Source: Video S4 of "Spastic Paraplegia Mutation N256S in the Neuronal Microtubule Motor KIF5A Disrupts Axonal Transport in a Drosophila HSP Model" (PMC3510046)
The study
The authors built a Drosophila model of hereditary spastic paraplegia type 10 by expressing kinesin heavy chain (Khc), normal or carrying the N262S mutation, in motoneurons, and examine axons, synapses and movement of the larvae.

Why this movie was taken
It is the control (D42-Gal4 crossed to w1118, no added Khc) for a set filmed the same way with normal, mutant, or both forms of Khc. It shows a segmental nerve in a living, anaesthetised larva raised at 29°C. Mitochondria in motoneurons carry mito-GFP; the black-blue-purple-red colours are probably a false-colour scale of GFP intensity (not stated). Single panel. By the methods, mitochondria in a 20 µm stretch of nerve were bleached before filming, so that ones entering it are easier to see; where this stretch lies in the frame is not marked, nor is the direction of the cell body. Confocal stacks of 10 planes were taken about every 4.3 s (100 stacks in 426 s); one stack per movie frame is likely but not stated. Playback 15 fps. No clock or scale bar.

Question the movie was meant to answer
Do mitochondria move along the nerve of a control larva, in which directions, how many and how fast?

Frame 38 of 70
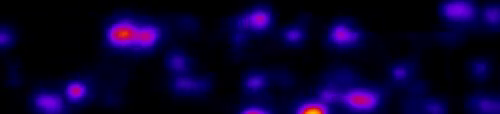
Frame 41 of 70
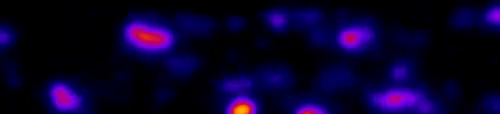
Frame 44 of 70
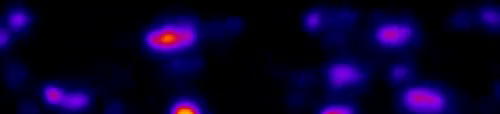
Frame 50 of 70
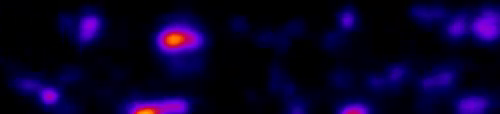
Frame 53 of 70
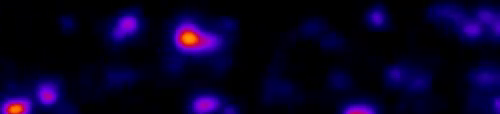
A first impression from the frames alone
Rear lobe brightens and rounds while the front lobe dims and thins, then they separate through a drawn-out bridge. Seen: the lobes are about equally bright near frame 36. From about 42 to 54 the rear becomes rounder and much brighter while the front fades to a thin extension (clearest in 53-54); a weak link remains around 56-60 and they are apart by 62. The notes favour two separate organelles because spacing was long constant. Opposite intensity changes and a thinning bridge would also fit one continuous matrix undergoing asymmetric constriction and fission, with much of the label kept in the rear (inference). Overlap with a dim organelle, rotation toward the optical axis, focus and blur between close neighbours could mimic this. The former pair's leader dims over a similar period, so uniform gain change is unlikely.

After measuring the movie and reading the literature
Light shifts rearward before a mitochondrial pair parts
In one living fly larva's nerve, one moving two-part mitochondrial object shifted part of its measured light from front to rear shortly before the parts separated, but the movie cannot tell one mitochondrion dividing from two that travelled close together.

First, what is untested: no raw stacks, membrane marker or photoactivation is available, and my bridge test could not detect an artificial bridge reliably. Whether the two lobes were one mitochondrion is therefore unknown. The evidence is 1 pair in 1 larva.

What is seen is real. A two-lobed object travels rightward, which is anterograde if Fig. 5A's labels apply to the movie. Its lobes have nearly equal peaks at frames 36-37. By 54-57 the rear is shorter, rounder and about 2.5 times brighter at its peak, while the front is longer and dimmer; they are well apart by 61-62.

The change is not only one of peaks. With spot widths fixed from the isolated organelles, the front holds 0.45 of the light at 36-40, 0.34 at 51, 0.27-0.28 at 52-55 and 0.32 once apart. The sum stays within about 13%. A model-free split shows the same late fall, from 0.41-0.50 to 0.35. I first reported no such shift from free-width fits. Composites made by pasting isolated organelles together show that those fits are biased, while fixed widths err by no more than 0.08. I therefore withdraw the claim that blur explains the sequence.

It is not a steady process, however. The share wandered between 0.38 and 0.51 over frames 30-47, was already 0.38-0.39 at three early frames, and rebounded to 0.37 at frame 60 while a third mitochondrion crossed the junction. Single objects also vary: 3-12% by aperture, up to about 20% by spot fits. Extra light lies between the lobes at 30-35 and 42-46, which suits a continuous body or a hidden third one.

In Video S6, the one other pair measured, two organelles with a visible gap merged and parted with shares near 0.3, 0.36 and 0.3. No lasting shift occurred, so the finding repeats in 0 of 1.

I narrowly favour two unequal mitochondria travelling together in a crowded projection, with light altered by overlap or orientation (0.5). Unequal division of one mitochondrion is a serious rival (0.3), and temporary fusion follows (0.15). The mechanism is inference in every case.

The source paper reports flux and velocity and does not discuss this; Fig. 5A shows the pair. Fusion and fission involving moving mitochondria in these axons are published, with 35 events (PMC4705540). What is left is a possible rearward shift of light before separation, in a single case, worth testing in raw stacks.

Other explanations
(a) One continuous mitochondrion divides unequally, with or without label moving rearward first: about 0.3. For: share fall before separation, roughly conserved sum, intervening light at 30-35 and 42-46. Against: share not monotonic; intervening light is near zero at 36-40 (+1.7) and 54-60 (+0.1); continuity never tested.
(b) Transient fusion, exchange of contents, then fission: about 0.15. For: contraction from 27-29 to about 21 px, then separation; described in this tissue (PMC4705540). Against: no mixing is demonstrable.
(c) Pure blur of two unchanging spots: about 0.03. Against: fixed-width controls.
(d) Global gain, bleaching or repeated frames: about 0.02. Isolated neighbours do not follow it, all consecutive frames differ.
TESTS that fission needs and could not be run: raw z-stacks, photoactivation of one lobe, outer-membrane or Drp1 marker. The bridge test was run and is NOT informative: injecting a bridge with 10% of the pair's light changed the midpoint residual by only about 0.4-3.2 units, and 20% by 1-7, comparable to scatter. It neither shows nor excludes a bridge.

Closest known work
PMC4705540 (opened in passages): mito-GFP in Drosophila third-instar motor axons; 35 fusion or fission events, 8 between moving mitochondria, judged against size fluctuation of separated mitochondria. Same: tissue, label, moving mitochondria that join and divide. Differs: single axons, 2 s intervals, photobleaching validation of fusion. Left as new: only a rearward shift of light before separation, in 1 pair, cause unknown; I did not find that described in the passages read.
PMC6258764 (opened in passages): photoconverted axonal mitochondria of mouse cortical neurons; fusion is mostly followed by fission. Different system and label.
PMC3368829: only the search-result opening seen.

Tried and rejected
WITHDRAWN from my first version: (1) 'share returns to its starting value': free-width fits gave 0.25-0.46 at 30-35, but fixed widths give 0.38-0.51. (2) 'Little change over 42-53': due to biased free-width fits. (3) 'S6 overlap creates a false equal phase (0.47, 0.76)': with fixed widths the S6 rise is only to 0.35-0.37. (4) 'Bridge explained by blur': the test lacks power. (5) 'Transient 12-18% extra light': not clear with fixed widths.
Fixed widths are themselves imperfect, since the front really lengthens at 52-54 (free-fit share 0.31-0.42 there). Single-spot tracking lost some fast objects; threshold sums jump when neighbours join; deconvolution is a hint only. Pixels are false-coloured and compressed, and probably projected, filtered or gamma-adjusted.

